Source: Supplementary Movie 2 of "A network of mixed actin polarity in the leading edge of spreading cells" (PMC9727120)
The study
The authors plate mouse embryonic fibroblasts (MEFs) on surfaces coated with galectin-8, an extracellular matrix protein that binds cell-surface glycans, and study how actin filaments are organised at the cell edge in the first minutes after contact. Most of the work is cryo-electron tomography of frozen cells; the light microscopy movies show living cells on the same coating.

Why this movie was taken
It is part of the basic description of MEFs on galectin-8 before the electron microscopy. It shows one living MEF transfected with Lifeact-mRuby, a red fluorescent label for filamentous actin, displayed here in cyan. Single panel, probably spinning disk confocal with a ×100 objective (the methods do not tie the instrument to this movie by name). The printed clock runs from 05:00 to 19:00, read as min:s; 57 frames, so about 15 s apart. Whether zero is the moment of plating is not stated. Scale bar 10 µm.

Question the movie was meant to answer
How do the cell outline and the actin signal behave over time on galectin-8?

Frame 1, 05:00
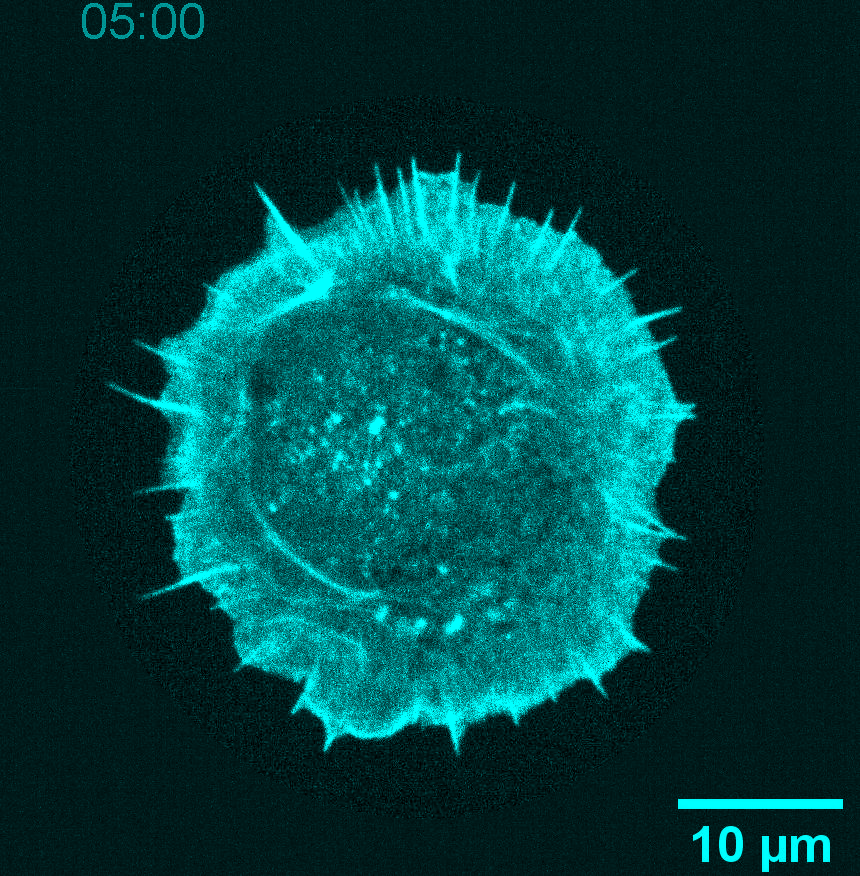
This fibroblast is spreading on galectin-8, a lectin coating that it grips through sugar chains on its surface proteins; in other work these include integrin β1, so adhesion can signal to actin. In spreading cells generally, Arp2/3-branched actin grows against the membrane to make a flat lamellipodium, formins and Ena/VASP elongate parallel filaments that fascin bundles into filopodia, and myosin II pulls on the network behind, driving it rearward. Lifeact reports where filaments are dense, but not their polarity or turnover, and neither myosin nor adhesions are labelled here. The movie tests whether the edge advances, holds or retracts, and how its actin reorganises.

At 05:00 the cell is already flattened to roughly 30–35 µm across and has no clear front or rear, as expected of isotropic spreading. An actin-rich margin several micrometres wide surrounds it, and filopodia project around nearly the whole perimeter, many with bundles rooted back into the margin, so the two kinds of protrusion coexist. Further in, curved bundles lie roughly parallel to the edge and partly enclose a dimmer centre; they are probably contractile arcs, with one thick bundle meeting a large radial spike. The central puncta may be actin on endocytic vesicles. One frame cannot show whether the edge is moving.

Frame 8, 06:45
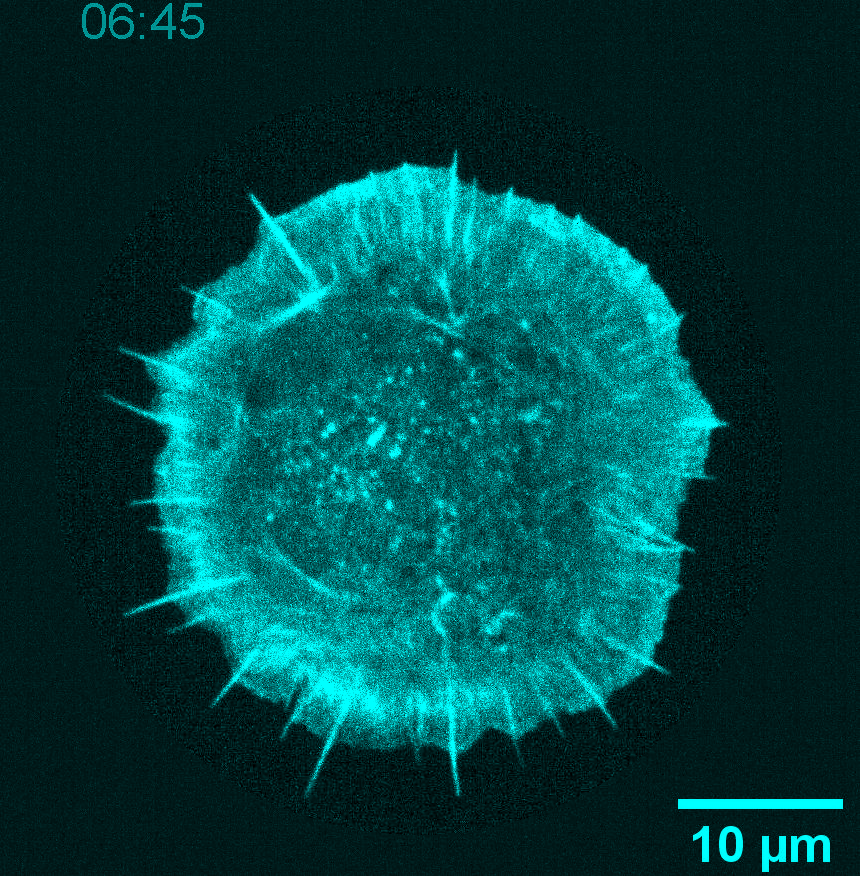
The cell is still spreading, but unevenly. Its edge moves out about 2 µm on the upper right, roughly 1 µm/min, and barely on the left. Around the top and upper right, the lamellipodium advances between the filopodia faster than their tips extend, so the former spikes become radial ribs within the sheet. From about 06:00 actin is concentrated along this advancing rim, probably from fresh Arp2/3-driven assembly. At the lower margin the sheet fills an earlier notch while several filopodia lengthen, so protrusion there takes both forms.

Inside, the upper-right arc thins and breaks to a short remnant, and the lower-left arc also fades, suggesting local disassembly or loss of tension, while the bundle joined to the large spike persists. An upper radial bundle reaches further inward, and by 06:30 a bent bundle appears in line with a lower filopodium. Rearward flow could be pulling these roots inward and buckling the latter, though its sudden appearance could also be movement into focus.

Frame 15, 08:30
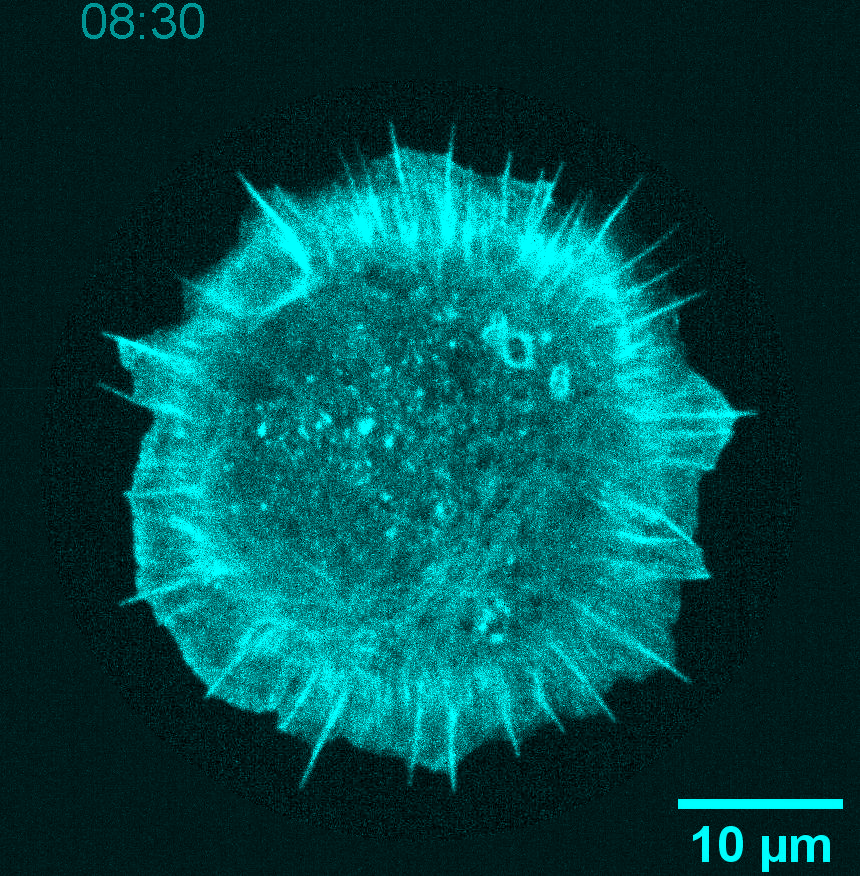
The cell keeps spreading, but its edge swaps programmes regionally. At the upper right, the fast lamellipodium stalls: its actin-rich rim dims from about 07:15, and filopodia emerge until several reach 3–4 µm past the sheet. Actin then concentrates around their inner roots, leaving a fainter, blurred fringe. Branched assembly has probably slowed while bundles keep elongating, with rearward flow compacting the network, though slight lifting of the edge could also blur it. Alternating filopodial and lamellipodial growth is also described for HeLa cells on galectin-8 (PMC8106957). The left and lower-left margins do the reverse, advancing 1–2.5 µm and overtaking filopodia whose tips barely move, while the right and lower right gain about 1 µm. Much of this falls in the last printed 15 s, when the interior also changes as much as in 30–45 s elsewhere; time may be missing there, so a burst is uncertain.

The bent lower bundle is gone by 07:00, and another appears beside its site at 07:45 and disappears by 08:15. The lower-left arc fades until 08:15 and the upper-right remnant goes too, but the arc joined to the large spike persists. Near the upper right, an actin patch appears by 07:15, dims, then returns in place as a 1–2 µm ring, joined by another by 08:30. These are probably actin-coated macropinosomes; small dorsal ruffles are an alternative.

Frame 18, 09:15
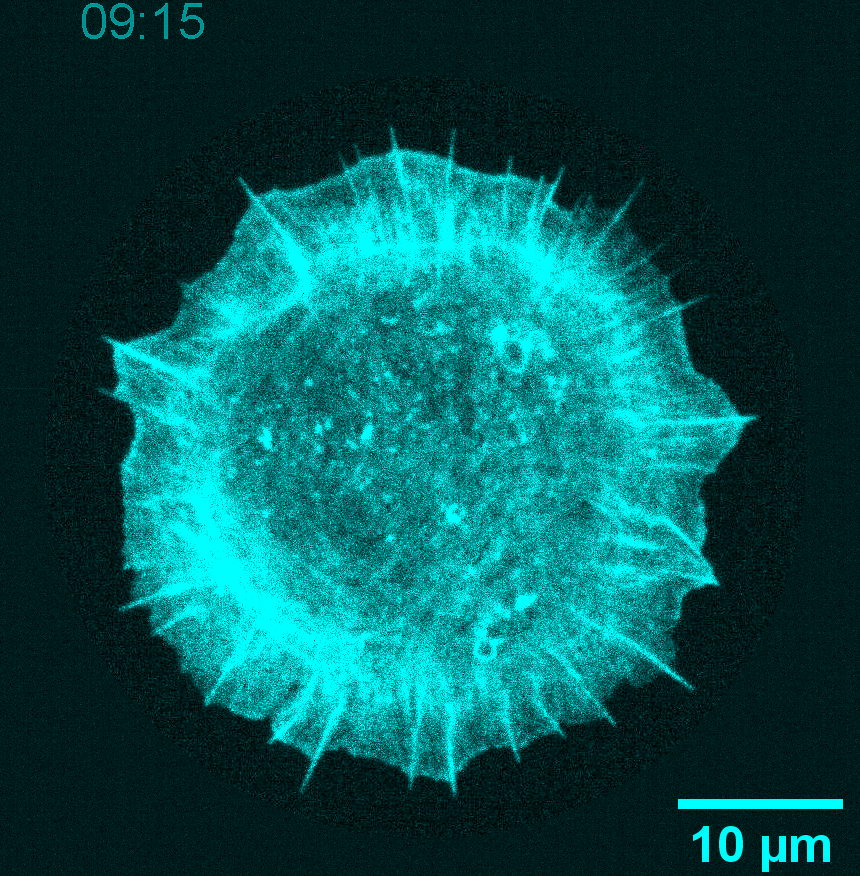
The cell is now building a dense actin belt at the inner side of its margin. Along the lower left, actin gathers 4–6 µm behind the edge by 09:00 and forms a broad curved band by 09:15. Across the top, a narrower transverse band begins to link the roots of the radial bundles. The whole cell brightens by about a fifth, but the lower-left belt by at least a third, so there it is probably real local accumulation: retrograde flow would carry lamellipodial actin inward, where myosin II may compact it into arcs. Local thickening or new assembly could also contribute. At the top the excess is small, and the change of pattern is the better evidence.

The edge gains about 0.5 µm along the left, top and right, but almost nothing at the lower left, which had just advanced. Compaction thus seems to follow protrusion there, as at the upper right. The sheet is increasingly scalloped between filopodia, which probably anchor it against membrane tension. The largest actin ring persists, but its smaller neighbour loses its coat by 09:15.

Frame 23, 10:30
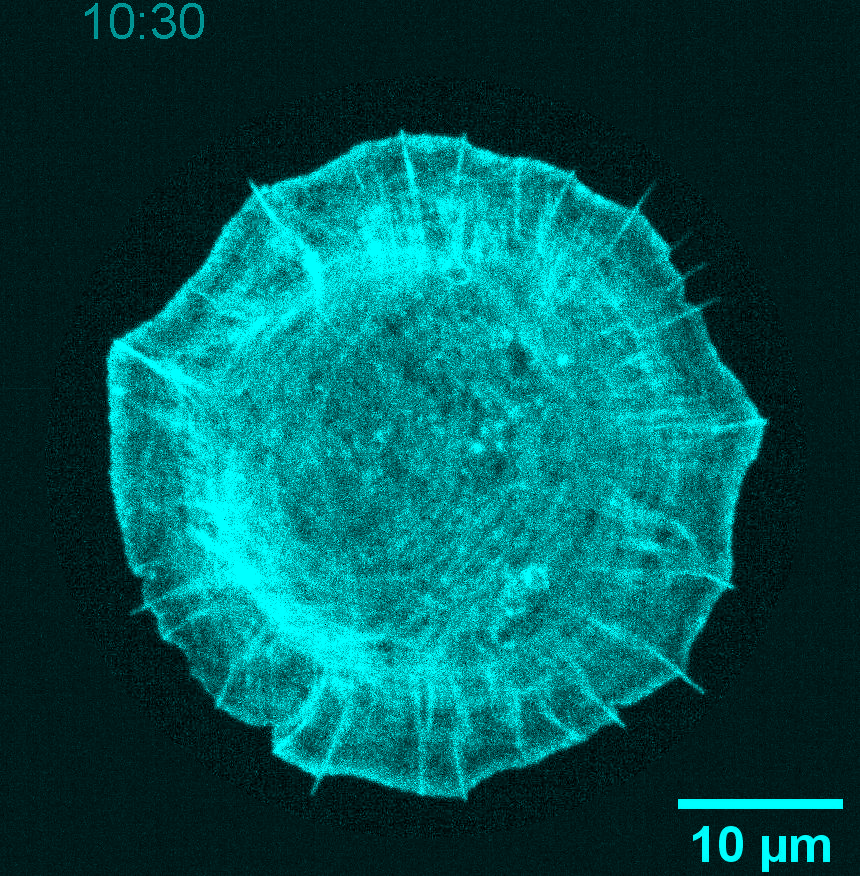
The cell speeds up its lamellipodial advance, now around most of its perimeter rather than in one sector, and its area grows at close to 100 µm²/min, against about 55 µm²/min before. The sheet gains roughly 1 µm or more along the left, top, right and bottom. It advances between filopodia whose tips hardly move, so the scalloped edge straightens and many filopodia become ribs ending at its corners. At the upper right, the blurred fringe resolves into a sharp margin by 09:45 and a nearly continuous actin-rich rim by 10:15. Branched assembly has probably restarted there.

The dense actin behind that margin breaks up as the rim forms: some disperses, and by 10:15 some forms a thin arc that drifts inward at about 0.5 µm/min. Actin therefore moves rearward here while the edge advances. The lower-left belt persists but narrows, and the edge outside it gains only 0.1–0.2 µm; stronger rearward pull or weaker assembly could explain this.

The large upper-right ring loses its coat by 09:45 and leaves a dark, actin-poor lumen, strengthening the macropinosome reading over dorsal ruffles. Rings at the lower right enlarge until about 10:00, then fade, while another ring appears beneath the top belt.

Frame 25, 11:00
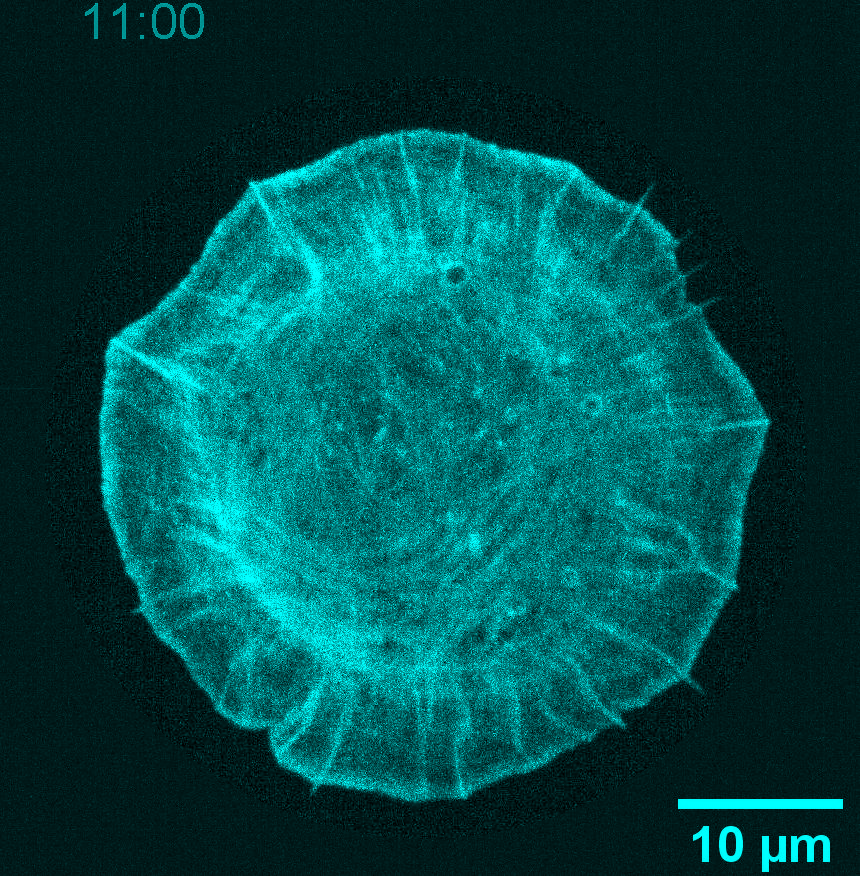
The cell keeps advancing its lamellipodium, and the previously lagging lower-left margin begins to join in. The sheet there fills the scallops between filopodia and nearly reaches their stationary tips, although its gain of 0.1–0.3 µm is still less than the 0.3–0.5 µm of most other margins. The dense lower-left belt is still present, so such a belt does not by itself prevent protrusion; local assembly probably increased enough to outpace rearward flow. A sharp notch remains beside the lower spike, perhaps where that bundle pins the membrane or where two independently spreading lobes meet, as in the petal-shaped outline of HeLa cells on galectin-8 (PMC8106957). The upper right advances like the rest, except among its exposed filopodia, where it gains under 0.2 µm. The top belt loosens by 11:00, although the whole signal also falls, so actual loss of filaments is uncertain.

The ring beneath the top belt becomes a dark lumen with a thin coat, as expected of an uncoating macropinosome. Another ring near the right spike is bright by 10:45 and weaker by 11:00. The lower-right site, active again, resolves from a patch into rings that then fade, suggesting coats last only tens of seconds.

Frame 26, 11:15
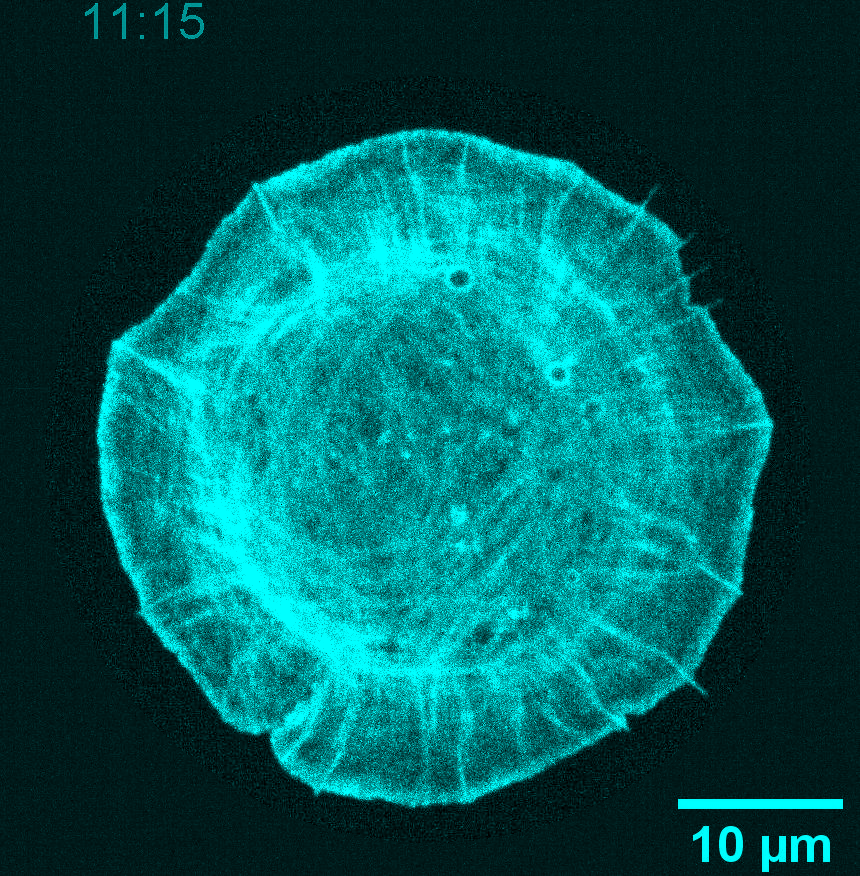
The cell's inner actin belt is becoming more continuous, while its edge keeps advancing at its earlier pace. The dense lower-left belt now runs on as a thin transverse band across the roots of the lower radial bundles, and a short curved segment is distinct behind the upper-right margin. Myosin II may be drawing rearward-flowing lamellipodial actin into arcs at this boundary, with the radial bundles as possible attachment points. The whole signal, including the centre, also rises, so the pattern is better evidence than brightness. The top belt is clear again too, so its loosening at 11:00 was probably largely that signal dip. Once a small shared shift is discounted, the edge gains 0.1–0.3 µm in these 15 s on all sides, with the lower left now included.

The ring near the right spike has lost most of its coat, leaving a faint dark lumen. About 2.5 µm further inward, beside an earlier actin patch, a sharply coated vesicle appears, probably another macropinosome. The vesicle beneath the top belt keeps its lumen and a distinct rim, so its uncoating is incomplete.

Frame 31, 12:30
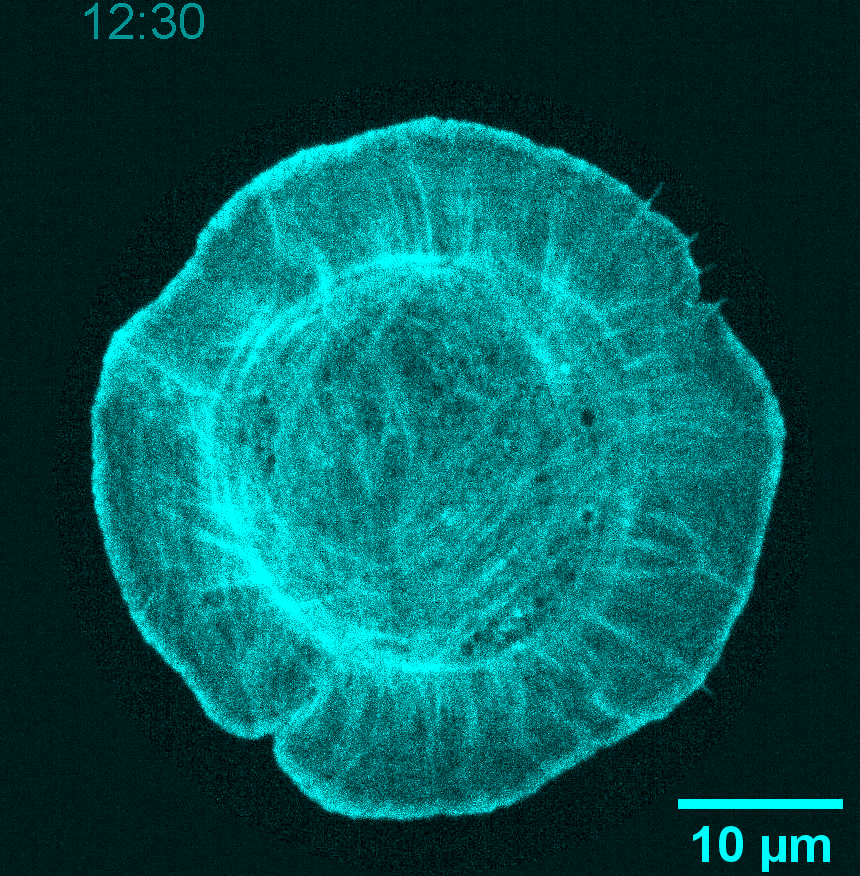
The cell now spreads almost isotropically by lamellipodial advance while its arcs flow inward. The edge gains about 0.5–0.8 µm on most sides and about 1 µm at the lower lobe. The sheet outgrows its radial bundles. Many ribs that ended at the margin now stop short of it, and the corners they held become rounded. Their tips have probably lost the elongation machinery, while branched assembly continues around them. Several upper-right filopodia remain exposed, and the notch beside the lower spike persists.

The diffuse inner belt sharpens into narrow arcs across the top and left, completing most of a ring about 25 µm wide that stays weakest on the right. Arcs 4–8 µm behind the edge move inward at about 0.4 µm/min, the fastest at the upper left near 1 µm/min, whereas the ring itself moves at about 0.25 µm/min. Faster outer arcs thus pile up on a slower ring, and the sheet outside widens. This fits actomyosin compaction fed by retrograde flow, though myosin is unlabelled.

A dark vesicle on the inner right gains a distinct coat at 12:00 and largely loses it by 12:30. Coats can therefore probably form around existing vesicles, so I overstated rings as simple uncoating after uptake.

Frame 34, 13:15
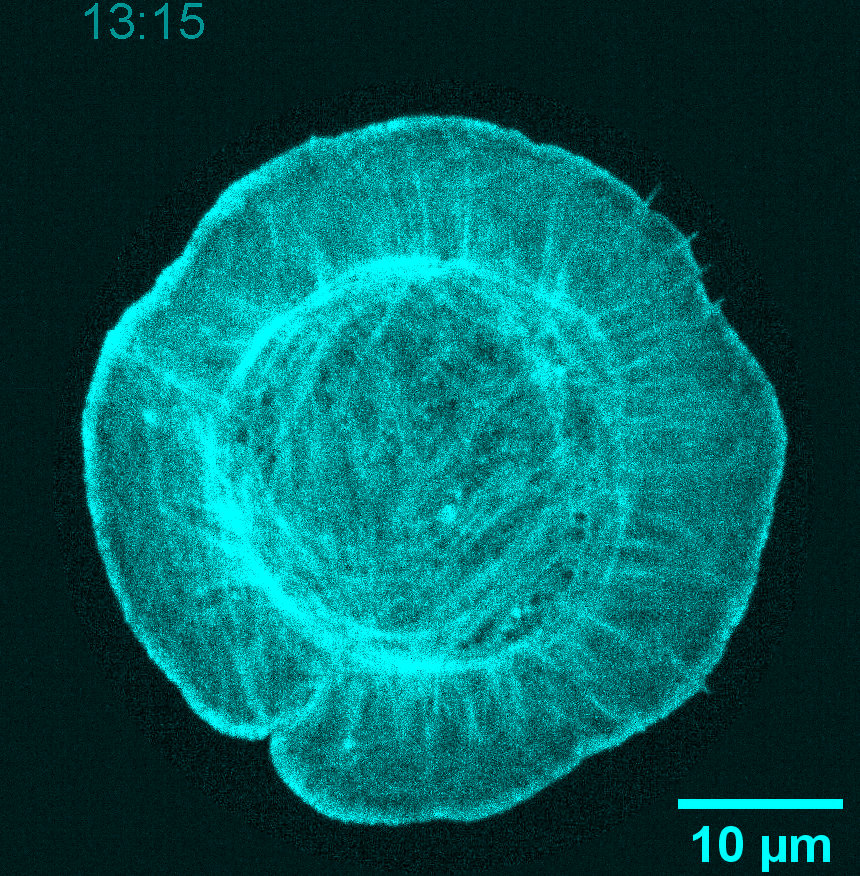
The cell is consolidating its transverse arcs while lamellipodial spreading slows over its whole edge, from over 0.1 µm to about 0.08 µm per 15 s. At the upper left, several thin arcs moving inward catch up with the ring and gather into one dense bundle by 13:00, which sits roughly 0.5 µm further inward by 13:15. On the right, thin concentric arcs now nearly close the ring. This bundling and inward movement, about 0.25 µm/min in the ring and faster outside it, strengthen the reading of actomyosin contraction on filaments supplied by rearward flow, although myosin is unlabelled.

The left edge advances about 0.3–0.4 µm and the upper-left hollow partly fills with 0.4–0.5 µm, but the top, right and bottom gain only about 0.1–0.3 µm. At the upper right, the sheet fills gaps between filopodia whose tips stay put. The corner of the notch beside the lower spike barely moves while the lobes on either side advance, so it persists. The lower radial bundles end well short of the margin, leaving an outer sheet without visible bundles.

An actin patch persists in the left sheet from about 13:00; it could be endocytic or a small ruffle.

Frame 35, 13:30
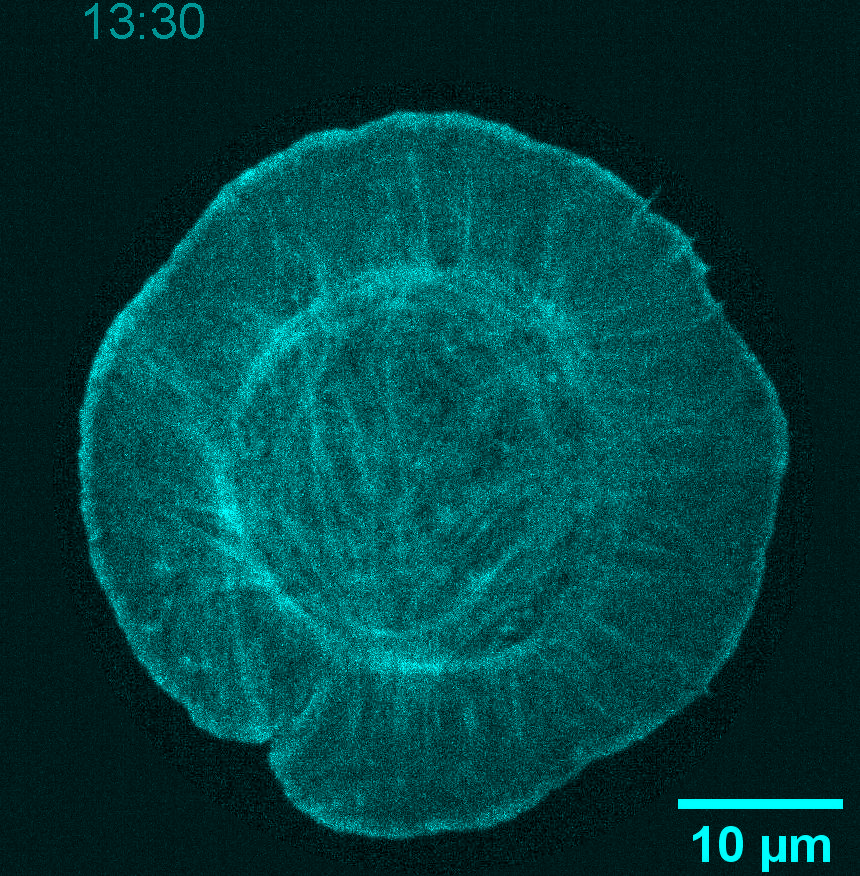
The cell's edge has moved outward and its arcs inward along the courses they were already on, but by more than 15 s would predict. The edge gains about 0.3 µm around the perimeter, against 0.08–0.1 µm in each of the preceding steps: most at the lower lobe (about 0.5–0.6 µm), 0.3–0.5 µm along the left and top, and about 0.1 µm on the right. Across the top, left and right, the arcs sit 0.3–0.4 µm further in. The cell pattern as a whole has changed about as much as in a minute of the preceding movie, so some time probably went unrecorded here. A burst of Arp2/3-driven assembly need not be invoked. The upper-left hollow fills into a smooth outline. At the upper right, the sheet reaches the nearly stationary tips of several filopodia, leaving one clearly exposed, and the notch beside the lower spike persists.

The Lifeact signal falls by about 40% across the whole cell, including the rim, so the dimmer ring cannot be taken as loss of actin. Its upper and right arcs do look more diffuse, while long bundles stand out inside it at the left and lower right. The arcs could be loosening or moving inward, but a focus change would look similar. The left-sheet actin patch is no longer distinct.

